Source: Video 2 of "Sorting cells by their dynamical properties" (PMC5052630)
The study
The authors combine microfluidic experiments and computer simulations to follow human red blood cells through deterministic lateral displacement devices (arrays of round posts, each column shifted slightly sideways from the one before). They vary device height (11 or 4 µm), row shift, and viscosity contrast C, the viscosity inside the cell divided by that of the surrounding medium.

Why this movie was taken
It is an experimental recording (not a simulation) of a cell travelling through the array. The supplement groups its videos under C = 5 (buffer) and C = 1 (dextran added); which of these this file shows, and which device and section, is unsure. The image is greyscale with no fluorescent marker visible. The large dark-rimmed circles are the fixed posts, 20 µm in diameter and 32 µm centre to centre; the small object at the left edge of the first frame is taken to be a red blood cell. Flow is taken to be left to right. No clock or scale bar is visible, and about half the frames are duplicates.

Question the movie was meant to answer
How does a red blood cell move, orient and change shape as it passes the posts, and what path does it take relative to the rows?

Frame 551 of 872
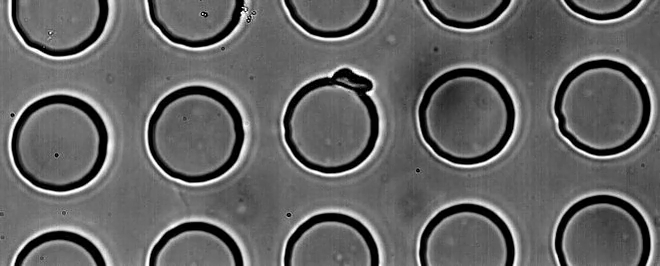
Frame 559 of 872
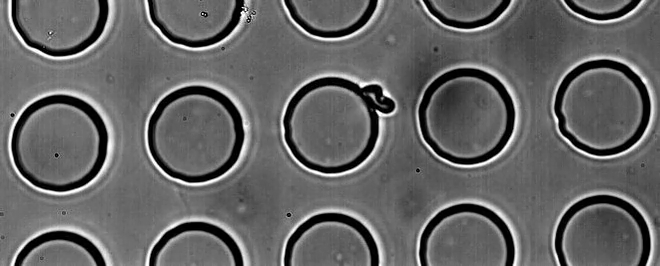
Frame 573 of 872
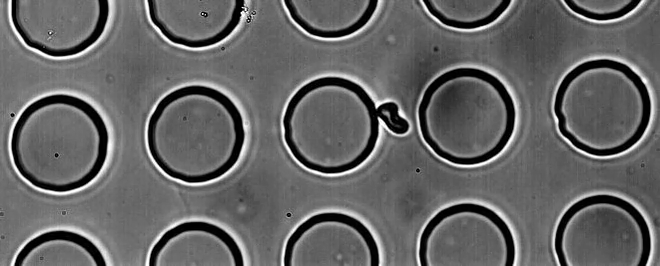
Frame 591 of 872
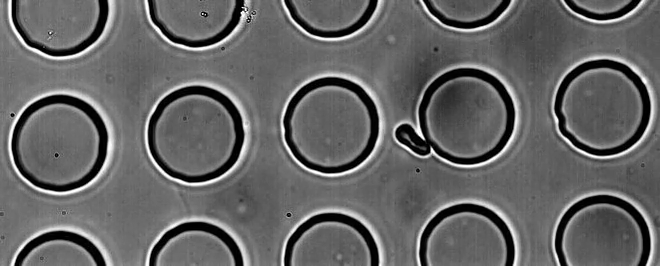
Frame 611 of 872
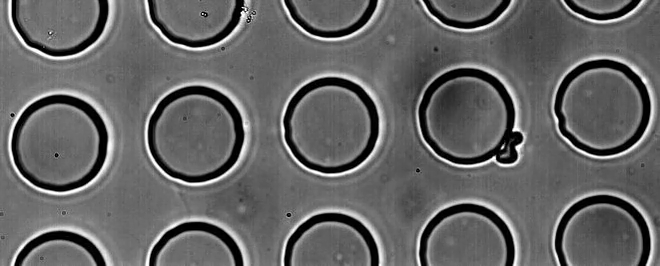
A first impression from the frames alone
The fold seems to switch from one face of the cell to the other, always opening away from the nearest post. Seen: the third cell folds at about 473-475, 559 and 611, each time opening away from the adjacent post. Following the body through its turns, two half turns in the same sense occur between 475 and 547, which brings the same face outward again by 559. No flip is seen between 559 and 611, yet the cell passes from above to below the posts, so its outward face at 611 should be the opposite one. Inference: both dimples can buckle, and the flow geometry chooses which one does. This argues against a permanent crease or a single weak or shape-remembering site. It goes beyond the simple recurrence of folds in the notes. An unseen roll out of the image plane could confuse the faces.

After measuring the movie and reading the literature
Either face of a red cell can fold
One red blood cell that bent open on one flat face above the posts bent open on its opposite face after slipping beneath them, and the only other cell that made the same crossing showed a weaker version, although an existing fold can also persist and end up facing a post.

Two tests that the idea needs cannot be run here: following a labelled membrane patch, and measuring the flow. What follows concerns geometric faces only, in two cells.

A red cell is a disc with two dimpled faces. The claim was that cell 3 folds about one face and later the other, always opening away from the post.

The word 'always' fails. The first fold lasts from 475 to 507, and from 487 to 503 it opens towards post 2. No new outward fold forms under post 5. Across all five cells there is no general outward rule: cell 4 has no outward notch above 30 px2 in 35 frames, though tilted cells make this count weak.

The switch itself holds in cell 3. Its axis makes about one full turn from 475 to 559, with the notch turning alongside until 507, so the same face folds at both times. It then slips below post 4 without flipping. The old notch is traceable until 593. The body turns about 100 degrees the other way, and a new notch grows on the opposite face from 605 to 617. Both faces are indented together at 605-613, so the new notch is not the old one carried round. A roll is unlikely: width/length is at most 0.51 here, against 0.84-0.90 for a face-on cell.

Cell 2 is the only other cell that changes lane. Its outward indentation also moves to the opposite face, without rolling (at most 0.43 during the swap). But its first dent is shallow and may be an ordinary dimple. So the sense of bending repeats in 2 of 2 cells, and clear folding of both faces in 1 of 2.

The other four movies do not test the switch. In s6 the two encounters examined fold outward with no swap; simulation s2 turns face-on; s4 and s5 were sampled coarsely.

Either face can therefore bend, which argues against a single foldable face in cell 3. That local flow picks the side is inference, and the persisting fold shows history matters too. Tank-treading of the membrane is not excluded.

The paper pictures the event: Fig. 2a's inset is very probably this cell, without comment on faces in the passages read. Fig. 3 and Supplementary Figs S3-S5 plot trajectories only. Nearest opened work, PMC8303182, already reports folded shapes in obstacle arrays that take seconds to recover. What remains new is face identity through a lane swap: one clear case, one weak. It is modest and mechanically unsurprising.

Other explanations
(1) Roll out of plane: against, width/length at most 0.51 and 0.43 in the two swaps versus 0.84-0.90 face-on, smooth frame-to-frame motion; about 5%. (2) Tank-treading bringing the same patch round: against, two indentations coexist and the paper says C=5 favours tumbling; for, no label, and shear under post 4 could be large; needed test (bead or labelled simulation) cannot be run here; about 15%. (3) One fixed crease or single weak face: against, the second face folds in cell 3; a bias to one face is not excluded, since the first fold at 475-503 is deeper and longer-lived. (4) Post-rim artefact: rejected for outward notches seen in raw pixels (559-577, 609-619, 261-265); real for post-side areas. (5) Ordinary biconcave dimple rather than a fold: probable for cell 2's first dent, not for cell 3 at 475-485, 559 or 611-617.

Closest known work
Nearest opened: PMC8303182 (keyword passages), red cells in obstacle arrays take reversible bent, folded and knizocyte shapes, highly folded ones lasting seconds; same kind of folding and already implies persistence; differs in that cells touching pillars are not considered and no face identity is mentioned in the passages read. PMC5052630 (source, opened): pictures the event, no face tracking. PMC6250888 (keyword passages): simulated infolding, including several infolded regions; different flows. PMC8767062 (keyword passages): tumbling and tank-treading background. PMC4213443: abstract only. Fischer 2004 on shape memory: seen only in a reference list. What is left as new: following face identity through a lane swap, in one clear and one weak case. Nine searches of open literature only.

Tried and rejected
Halo-inclusive silhouette inflated widths; replaced by the dark-body contour. Count of outward versus post-facing notches over all 5 cells does not support a general outward rule: cell 4 has none, and tilted cells give dimple highlights that register as notches (cell 5 at 843-845). Simulation s2 as a labelled control failed because the cell rolls. My first report called cell 2 an independent repeat without saying its first dent falls below 30 px2; narrowed here. No p-value: two cells.

